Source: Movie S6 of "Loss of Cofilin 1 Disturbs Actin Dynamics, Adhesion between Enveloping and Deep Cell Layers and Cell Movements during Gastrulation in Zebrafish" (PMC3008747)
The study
The authors inject one- to four-cell zebrafish embryos with antisense morpholinos that block translation of cofilin 1 (cfl1), a protein that binds and severs actin filaments, and test what it does in cell movements during gastrulation.

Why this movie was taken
It is part of an assay of cell protrusions (pseudopods) in involuting cells. It shows prechordal plate cells, viewed from the anterior side, in a wild-type embryo injected with the cfl1 morpholino tMO1; a companion movie shows an embryo given a standard control morpholino. The embryo was dechorionated, mounted in low-melting-point agarose at the shield stage and filmed at about 75-90% epiboly, at the apparent margin of the involuting cells. Single panel, greyscale DIC, no fluorescent marker, 40x water-immersion objective. Anterior is toward the top left corner. The stated timing is 15 min at 15 s intervals, but the file has about 113 distinct frames, more than this gives, so the time per frame is unsure. No clock or scale bar is visible in the first and last frames.

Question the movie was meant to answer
Do prechordal plate cells in a cfl1 morpholino-injected embryo form pseudopods, how many and where, and how do the cells move?

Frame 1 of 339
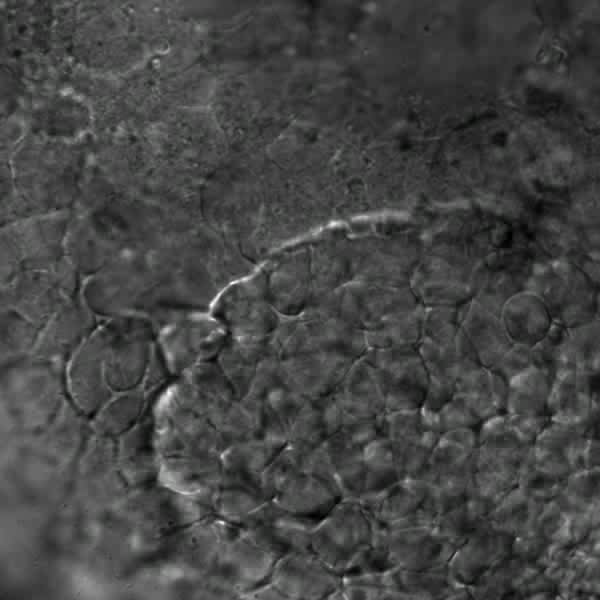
The prechordal plate is the leading group of involuted mesendoderm. In a normal embryo these cells crawl anteriorly as a cohesive sheet between the overlying epiblast and the yolk cell, holding together through cadherin adhesion while actin-driven protrusions at their front gain traction. Cofilin 1 severs and disassembles older filaments, which returns actin monomers for new growth and lets cortex and protrusions remodel. The morpholino lowers Cofilin 1 supply by blocking translation, so the movie asks whether cells short of it can still extend and retract pseudopods, and whether the group still advances.

At the start, the cells form a compact mass, with rounded to polygonal cells pressed against one another. Its anterior border is a mostly smooth, continuous arc. One fine, curved line leaves it near the notch and runs outward for more than a cell diameter; it leads into a larger outline, so it is more likely a border in another layer than a pseudopod. The flank is less even: a small knob sits in a notch between bulging cells there, perhaps a bleb, a short protrusion or part of a neighbouring cell. A few cells lie just outside this flank, against the main group. Unlabelled DIC shows cell borders but not actin, and thin protrusions could be missed; one frame cannot show whether the smooth front is stalled or simply between extensions.

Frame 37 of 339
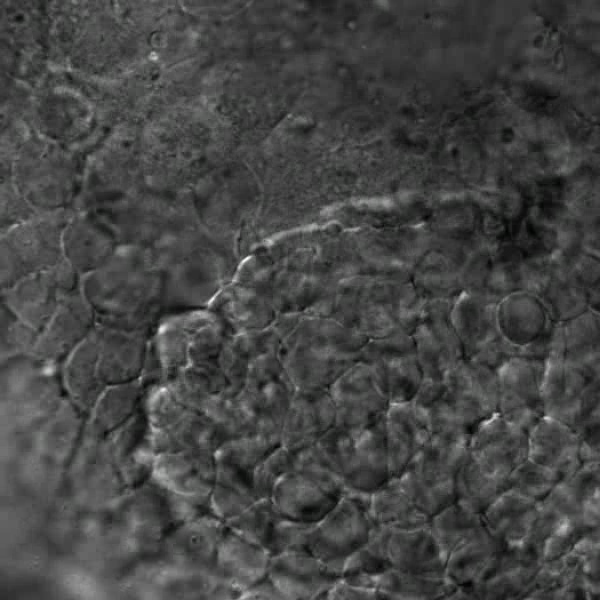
The cells are remodelling their outer surfaces and already edging forward together. The packed interior shifts anteriorly by roughly a sixth of a cell diameter, more than the large cells outside, and the forward arc pushes ahead by about a quarter as a broad, low edge. The stretch toward the notch gains less, which leaves a step between the two. From that step a slender, doubled process stands out about two-thirds of the way through; it is about half a cell long, stays attached to the margin and is already shorter by the end. That makes it a reasonable filopodium candidate, although a fold in another layer is not excluded. Other fine lines ahead look more like borders of an outside cell. A small round bump appears on the arc early and persists without lengthening, so it is not an obvious pseudopod.

At the notch, the knob broadens and ends up within the outline of a bulging cell, so it is more likely part of a rounded cell than a brief bleb. These cells can therefore still change shape. Slow actin turnover after Cofilin 1 loss could favour broad bulges over elongated protrusions, but DIC cannot test this.

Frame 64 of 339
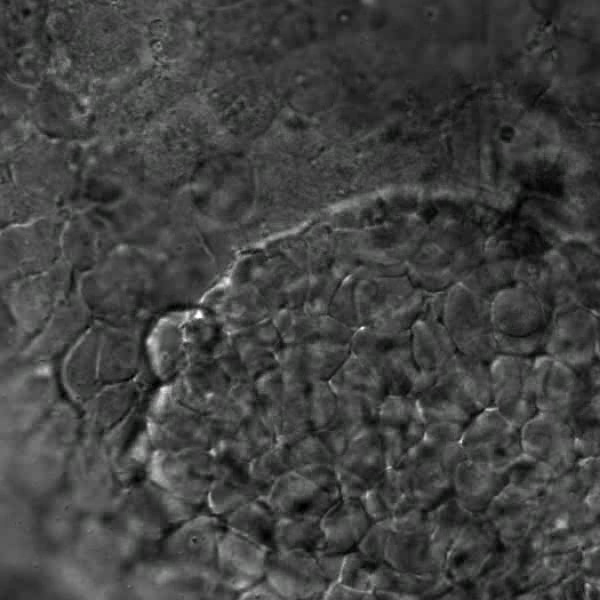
The slender process at the step is drawn in while the lagging stretch beside the notch catches up, so this margin can both extend and retract. The process shortens stepwise to a stub and is gone about two-thirds of the way through. A thin, low-contrast edge then appears ahead of the cell beside the notch and widens outward by a fraction of a cell; by the end, the stepped front is a nearly continuous arc. Its veil-like form suggests a flat, actin-driven protrusion, though a bleb or a cell edge entering focus could look similar. Meanwhile a straight, thin line about a cell diameter long comes into view ahead of this stretch and meets the margin for a few moments. It could be a long filopodium or a border in another layer; its growth was not seen.

The notch cell changes from squarish to rounded, probably as cortical tension pulls its surface in. The knob beside it first stands out as a distinct round body, then becomes smaller and rougher. That weakens my earlier reading that it was simply part of a rounded cell. Residual Cofilin 1 or related actin-severing proteins may support this remodelling, but DIC cannot tell. Neighbours keep their contacts as the interior shifts forward again, by about a seventh of a cell diameter.

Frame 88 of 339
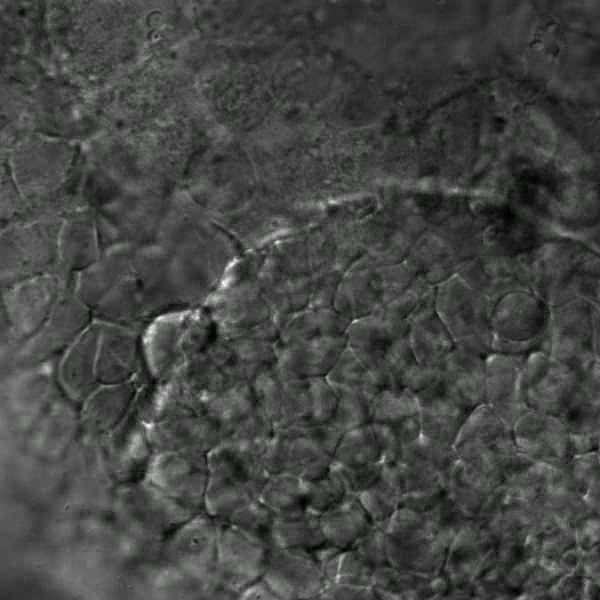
The marginal cells keep reshaping their surfaces, and one now carries a slender process, a strong pseudopod candidate. Beside the notch, a cell first rounds out into a smooth, thin-rimmed bulge that persists briefly and then flattens into a more ragged edge. That sequence fits a bleb, in which pressure pushes out weakly attached membrane before a rebuilt actin cortex pulls it back, although a short lobe moving through focus could look similar.

Farther along the arc, a thin, tapering spike points outward from the margin, most of a cell diameter long. It becomes distinct only late. The faint straight line I described before lay close by until shortly beforehand, so the spike may not be newly grown and could be a border in another layer; staying attached and then retracting would support a protrusion.

The notch cell rounds up, then turns more angular. Neighbours keep their contacts. Interior cells shift by less than a tenth of a cell diameter, scarcely more than the cells outside, so this surface activity is not yet matched by clear collective movement.

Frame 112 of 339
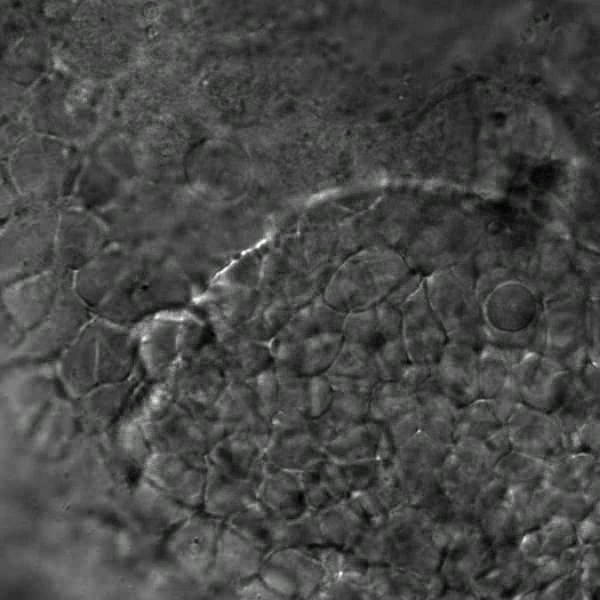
The marginal cells give up their slender processes and draw the border smooth, so pseudopod activity here is brief and leaves no lasting extension. The tapering spike lasts through the first half. It stays attached at its base, reaches about a cell diameter and swings flatter along the margin before it fades, which a protrusion could do more easily than a fixed border in another layer. While it is still present, one or two finer, shorter lines stand out closer to the notch, and they vanish too. By the end, that stretch is a clean, nearly straight edge. These look like short-lived filopodia, but the spike loses contrast rather than visibly shortening, so retraction is not proven.

At the notch, the knob first sharpens into a round body, then settles beside the bulging cell under a shared flattened edge, which later rounds. Two abutting cells or lobes now seem likelier than a retracting bleb, with cortical tension and adhesion probably smoothing their outer surface.

Interior cells shift slightly anteriorly, but outlines ahead of the border shift similarly, so whole-embryo drift could explain it. Cells can still reshape with reduced Cofilin 1, without clear forward gain at this margin.

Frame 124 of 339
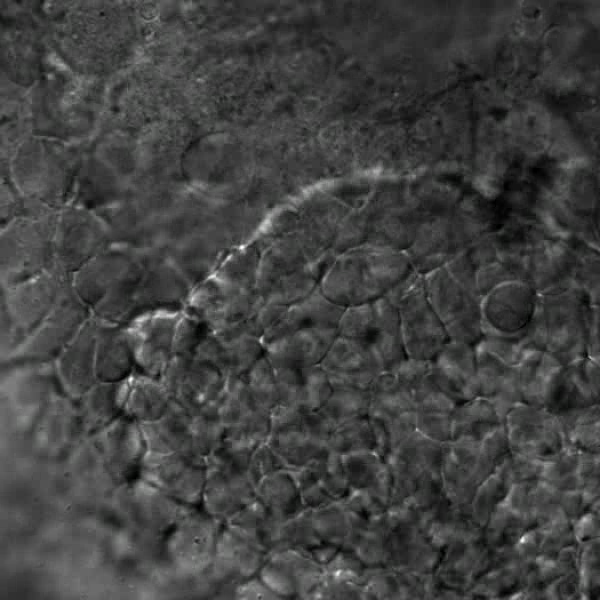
The marginal cells loosen the smooth edge they had just formed and return to small-scale surface activity, still without a long pseudopod. Next to the notch, the nearly straight border breaks into shallow scallops with small beads along it. These could be tiny blebs or ruffles driven by uneven cortical tension, or simply the separate edges of neighbouring cells. A faint line pointing outward near the notch is visible through several moments but does not clearly lengthen, so a border in another layer remains as likely as a filopodium.

The notch cell goes from rounded to angular, its outer corner drawn toward the cell outside it, while its inner side meets the margin at a tight junction-like point. Just below, a rounded lobe replaces a ragged flank edge, either bulging out or entering focus.

The forward arc shifts anteriorly by a small fraction of a cell while the large round body inside barely moves. This may be slight local spreading, but focus shifts too, so sustained migration is not shown.

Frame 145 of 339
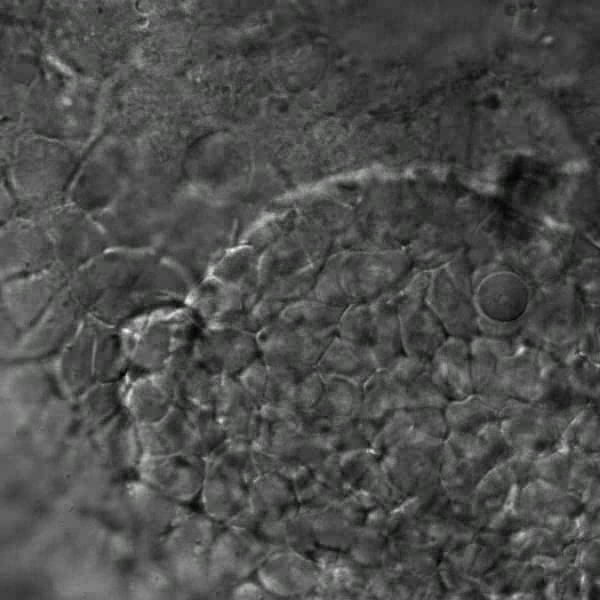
The marginal cells cycle again between a taut edge and small bulges, while the mass holds together and gains little ground. Next to the notch, the scallops first draw into a nearly straight border as a smooth, rounded body shows just behind the rim farther along and then shrinks, perhaps a low bleb. Late in the interval the border gives way to rounded cell fronts, one with a sharply defined cap, and a short, thin spike stands out from the margin just beyond it. Its growth was not seen. Ahead of the forward arc a faint dark rod also appears, about half a cell long, a second filopodium candidate or a fold in another layer. Fine lines fan briefly from the junction at the notch.

The faint line I had considered a possible filopodium now reads as a curved stretch of the outline of a large cell outside the margin, so it is probably not a protrusion.

The small lobe beside the notch cell rounds up under their shared edge, supporting two abutting cells or lobes. Interior cells keep their contacts and move forward by about a tenth of a cell diameter while the cells outside hardly move, so this small shift is not simply drift. DIC cannot show whether reduced Cofilin 1 limits these cells to local reshaping.

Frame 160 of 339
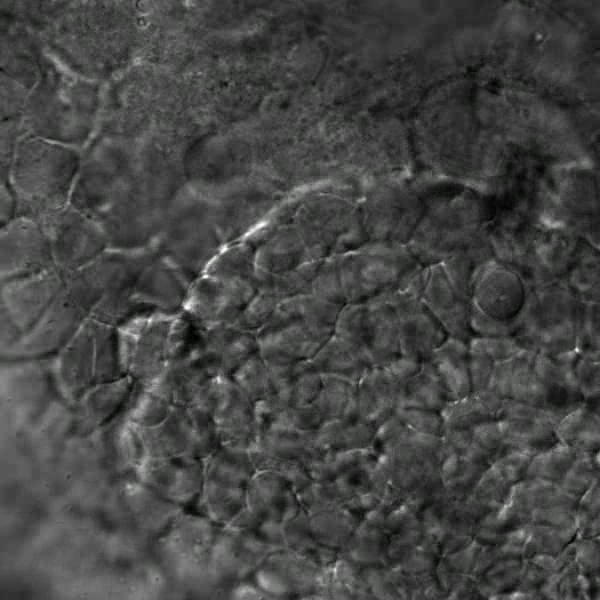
The marginal cells smooth their shared border again, and no pseudopod near the notch lasts. The short spike stays on the margin through the first half, curved and attached, then loses definition and leaves only a faint stub. The dark rod ahead of the forward arc fades over the same time. Both fit brief filopodium-like protrusions, though neither was seen to shorten cleanly. Next to the notch, the rounded fronts and the sharp cap merge into one thin, continuous edge: this stretch fills outward by a small fraction of a cell, while the arc farther forward gains no ground. Cortical tension along adherent cells probably draws the outline smooth, perhaps with slight local spreading. By the end, an upright dark line most of a cell diameter long stands on the forward arc; it joins dark outlines farther out, so a border in another layer is as likely as a pseudopod.

On the flank just below the notch, the lobe loses its bright rounded rim and a smoother, slanting edge replaces it, while a cell outside becomes sharply outlined. The lobe may have flattened or drawn in, but focus shifts too: outlines of large polygonal cells ahead sharpen, probably a covering layer.

Interior cells stay packed and shift only slightly.

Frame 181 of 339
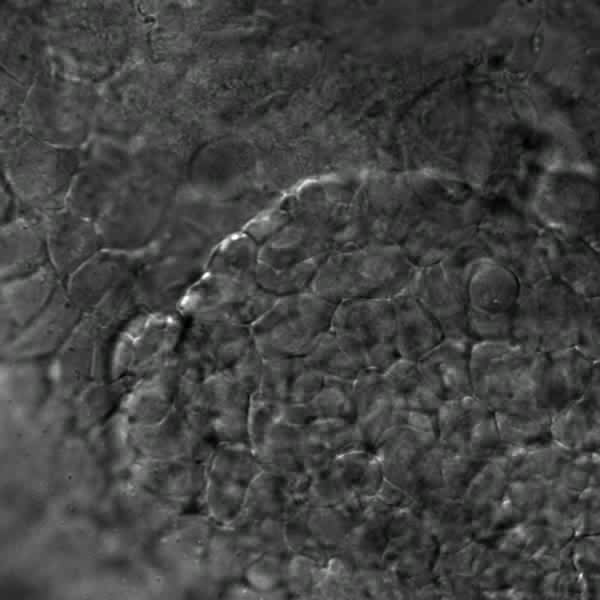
The marginal cells round up individually again, and the smooth shared border breaks into a row of convex fronts. The change starts in the stretch beside the notch and later appears farther forward, where a small, pale lobe becomes distinct between two cells. By the end, dark creases separate the fronts and one has a clear rounded cap. Cortical tension probably pulls each free surface convex while contacts hold behind it; low, bleb-like bulging or a different focal depth could look similar. The upright dark line on the forward arc fades, and the faint stub near the notch fades early, so neither becomes a lasting pseudopod.

The notch cell changes from squarish to domed. A smooth outer rim lies slightly beyond its angular inner line, as expected if membrane bulged away from the older cortex, though overlapping cells could also give two edges. The knob narrows and disappears into the dark cleft, so whether it is a separate cell remains open.

The front gains little ground, but the round body moves forward by nearly a tenth of a cell diameter while the cells outside stay in place. Whole-embryo drift therefore does not explain it; at least part of the mass is advancing past that layer.

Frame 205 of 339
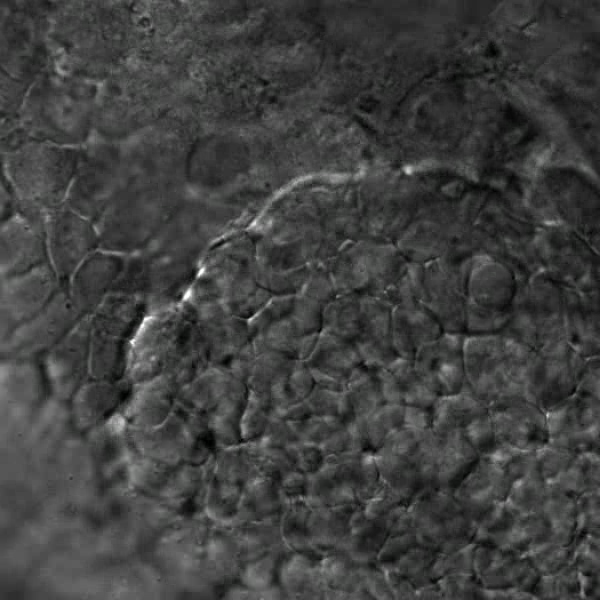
The marginal cells pull their separate rounded fronts back into a shared, taut border. On the forward arc the creases fade until several cells lie behind one smooth rim, which by the end begins to bulge slightly outward. Cortical tension along adherent cells probably smooths the outline, although focus also shifts.

The notch cell changes most. Its smooth outer rim fades stepwise while the angular inner line stays nearly in place and becomes the cell's outer edge. That fits a bleb whose membrane is drawn back to a rebuilt cortex, but an overlapping cell leaving focus would look the same; an elongated cell just outside becomes sharply outlined meanwhile. The cleft beside the margin softens, so the notch grows shallower.

Late on, a fine, frilled fringe lies just outside the step between the notch stretch and the forward arc, possibly ruffles or very short filopodia. Farther forward, a thick, oblique dark process also comes into view ahead of the arc, its outer end most of a cell diameter away. It may be a pseudopod or an edge in an overlying layer, since its growth was not seen. Interior cells stay packed and gain only a small fraction of a cell on those outside.

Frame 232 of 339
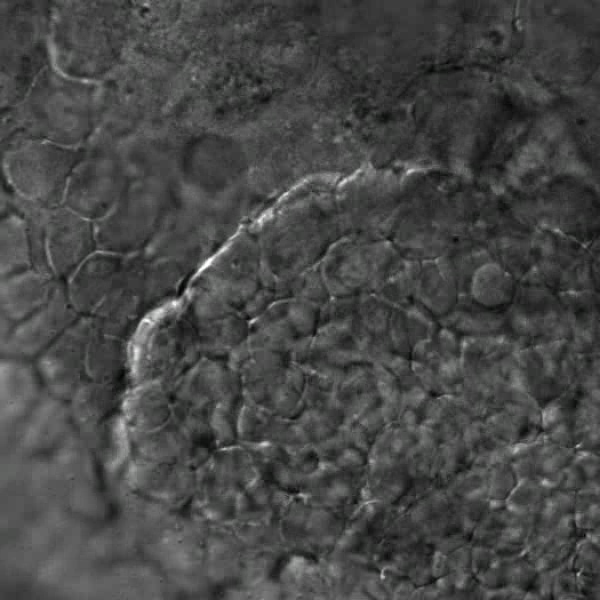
One front cell on the forward arc swells and flattens twice, while its neighbours make small, short-lived protrusions and the margin makes no net advance. A smooth, pale rim first rises by up to a fifth of a cell diameter beyond an older inner line, sinks back, and rises again at the end. This double contour and quick return fit repeated blebbing, a protrusion type that prechordal plate cells are known to use [PMC2994655].

The frilled fringe at the step first stands out more, then flattens into low ridges and merges into a smooth edge, as ruffles would when taken back. A thin spike, over half a cell long, then points outward from the same stretch; it turns more upright, fades and is gone by the end, making it a filopodium candidate. The thick oblique process ahead of the forward arc broadens and fades over most of the interval.

The notch cell changes from angular to a smooth dome that persists, and fine streaks develop parallel to its rim. They may be membrane folds or overlapping thin edges; DIC cannot identify them as actin bundles. Its outline becomes more continuous with the flank cell below, probably through tension and adhesion. Focus shifts inside the mass, so the round body's smaller outline need not mean shrinkage.

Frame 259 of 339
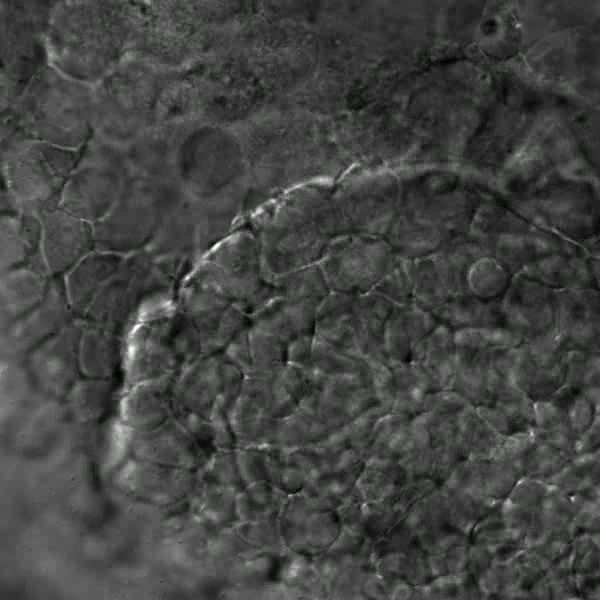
A front cell on the forward arc extends the clearest pseudopod so far. A thin, straight process appears on it a third of the way through, lengthens from about half a cell to most of a cell diameter while attached to the margin, and is gone just before the end. Such stepwise lengthening is what a growing, actin-filled filopodium would show. The same cell's smooth front first flattens, then bulges again beneath the process, a further cycle of the swelling I described before.

From the junction between the notch cell and the forward arc, short lines emerge about midway, spread into a small branched tuft and then narrow to one or two dark lines. Similar lines fanned there earlier, so these too may be filopodia, though folds or attachments to an overlying cell are possible. Between these sites, one small front rounds up between creases, then becomes a beaded, frilled edge, consistent with a low bleb giving way to ruffles as cortical actin rebuilds.

The notch cell's dome flattens into a squarer top with a doubled edge, and its streaks fade, so they were probably transient folds. Residual Cofilin 1 may support this protrusive activity. The interior moves forward by about a tenth of a cell diameter while the cells outside barely move.

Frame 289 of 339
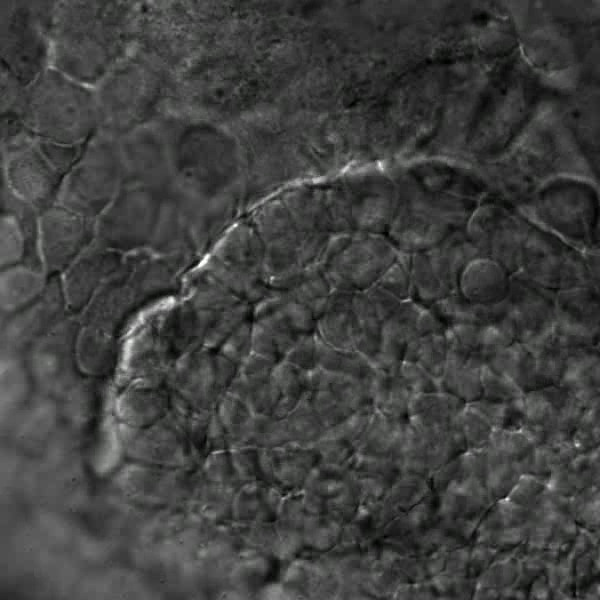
The marginal cells absorb their fine frills back into a shared, taut border, and one front cell swells once more. On the forward arc the beaded fringe gives way to a broad, smooth front that stands out as a shoulder before flattening into the rim. It is the same stretch that rose and sank before, at a similar spacing, so the cell seems to be blebbing repeatedly rather than being smoothed once; its membrane probably bulges and is then drawn back by renewed cortex.

At the notch, the branched tuft soon loses definition and leaves a clean junction, so it was short-lived; later a small, kinked edge bridges the cleft. The notch cell loses its doubled, square top and becomes a smooth dome sloping into its neighbours, making the notch shallower. Its flank spreads outward slightly.

A short, forked spike stands at the border between two marginal cells early to midway. Short dark rods then appear on the forward arc and remain at the end, some slightly clear of the rim. They are filopodium candidates. Such small-scale remodelling evidently continues in this morpholino-injected embryo. The interior again gains about a tenth of a cell diameter while the cells outside hardly move.

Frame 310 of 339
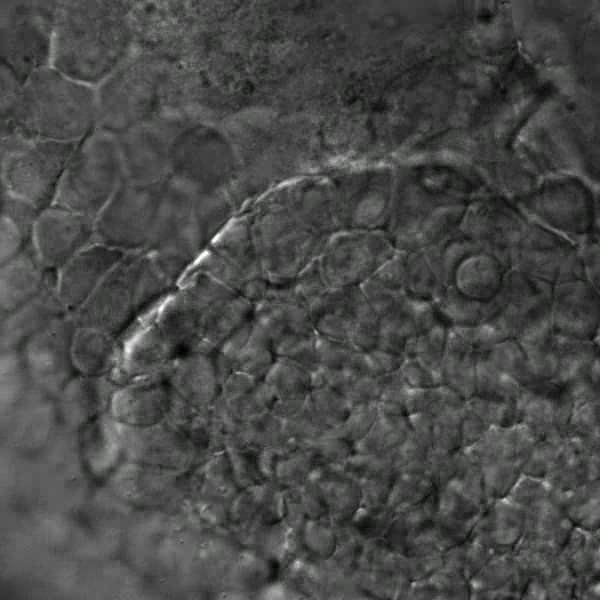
The marginal cells pull their outer surfaces into one nearly straight border, and the notch almost disappears with little forward gain. The notch cell flattens gradually from a dome into a slanting edge in line with its neighbour. At the junction, the kinked edge fills in early, and a small hooked lobe remains there at the end. Adhesion and cortical tension probably align the free surfaces, though the focal plane also shifts.

Farther along the arc, a broad, pale, smooth hump swells beyond the older rim, then sinks back into it. The inner line left behind fits a bleb, and this is the same front cell as before, rising again after a similar pause. The forward arc's dark rods persist for most of the interval, then disappear. Short lines fan outward midway along the margin late and soon fade, so they are again only brief filopodium candidates.

The round body lies within a larger outline, as it has at times before, so it is probably inside a cell rather than a small cell itself. It moves forward by nearly a tenth of a cell diameter, about twice as far as the cells outside, so drift is not the whole explanation.

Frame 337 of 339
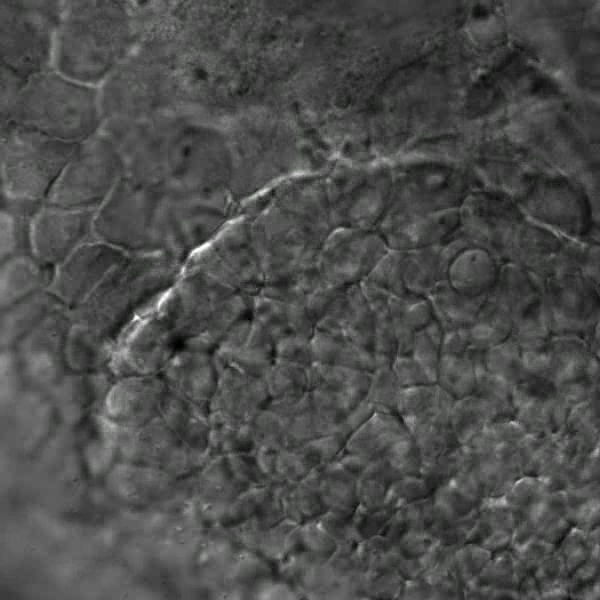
The marginal cells become more protrusive at the end, and the forward arc gives thick, conspicuous pseudopod candidates. The front cell there bulges once more beside a deep crease; the crease then fills and the rim evens out, another cycle of the bleb-like swelling. Dark processes then appear ahead of this stretch, reaching about a cell diameter outward, a length similar to that of the longest earlier spike, before breaking into a beaded row. Extension followed by partial retraction would fit, but focus shifts, so folds or borders in an overlying layer remain possible.

Midway along the margin, fine lines fan out, a thin lip stands off the rim, and a small forked tuft remains. At the notch, the hooked lobe squares into a step and then smooths, while the notch cell's flank end becomes frilled.

The round body and interior shift forward slightly while the cells outside stay still, so the group is still advancing slowly relative to that layer. Reduced Cofilin 1 has therefore abolished neither protrusions nor collective movement in this embryo, but whether their number or persistence is altered needs comparison with controls.

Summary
Prechordal plate cells normally advance together, using actin protrusions for traction, adhesion for cohesion and cortical tension to shape free surfaces. Cofilin 1 recycles the actin this remodelling needs. Here, with its translation targeted, the cells stayed packed, kept changing their outer surfaces and moved slowly forward. Slender processes came and went (frames 25-55, 85-103, 241-253 and near 328), the margin alternated between taut and scalloped, and the notch had largely filled by 310.

The border advanced by nearly one cell diameter and the interior by slightly more than one. Large cells outside the flank moved by only half a cell, mostly before frame 145; afterwards the interior still gained more than half a cell while they gained less than a fifth. Slow collective advance is therefore real, with drift mainly early on. At 15 s per image, 113 images would last 28 minutes, not 15, so I give no speeds.

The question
Partly. The cells form pseudopods, all seen at the outer margin: at the notch junction, midway along the border and on the forward arc. I find roughly ten candidates. Three behave most like protrusions: one shortens to a stub (28-55), one stays attached while swinging (88-103), and one lengthens to most of a cell diameter (241-253). The longest reach about one cell diameter, and most fade within an interval. The number is approximate, because focus shifts, overlying borders look similar and DIC misses thin protrusions, particularly between packed cells. Cells move as a cohesive group toward anterior. The companion control also shows spikes up to about a cell diameter and an obvious round bleb, and its border covers a similar distance over the same number of images. With one embryo each and uncertain timing, no effect of Cofilin 1 loss can be read from this pair.

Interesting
First, one front cell on the forward arc swells and flattens regularly, peaking near frames 208, 232, 253, 277, 295 and 319, about every seven or eight images (roughly one to two minutes, depending on the true interval). Neither the interior nor the outside cells shift in this rhythm, and I found no such rhythm in the control border. Confidence is high for the repetition, low that the morpholino causes it. Repeated blebbing is likely; isolated prechordal plate cells can send blebs around their circumference [PMC2994655]. Image membrane and actin reporters in z-stacks in morphants, controls and cfl1 mRNA rescues, then inhibit myosin mildly.

Second, the notch fills as flank and front align (frames 1, 259, 337), perhaps because adhesion and tension round up the group, or because cells shift into the gap. Confidence is moderate for closure, low for mechanism. Track mosaic-labelled cells and reduce E-cadherin locally.

Third, a smooth round body persists inside the mass, at times within a larger outline (frames 112, 172-205, 310). It could be a large vacuole, an engulfed dying cell, a nucleus or a rounded cell. Persistence is fairly certain, identity unknown. Membrane, nuclear and acidic-compartment labels plus a cell-death marker would discriminate.

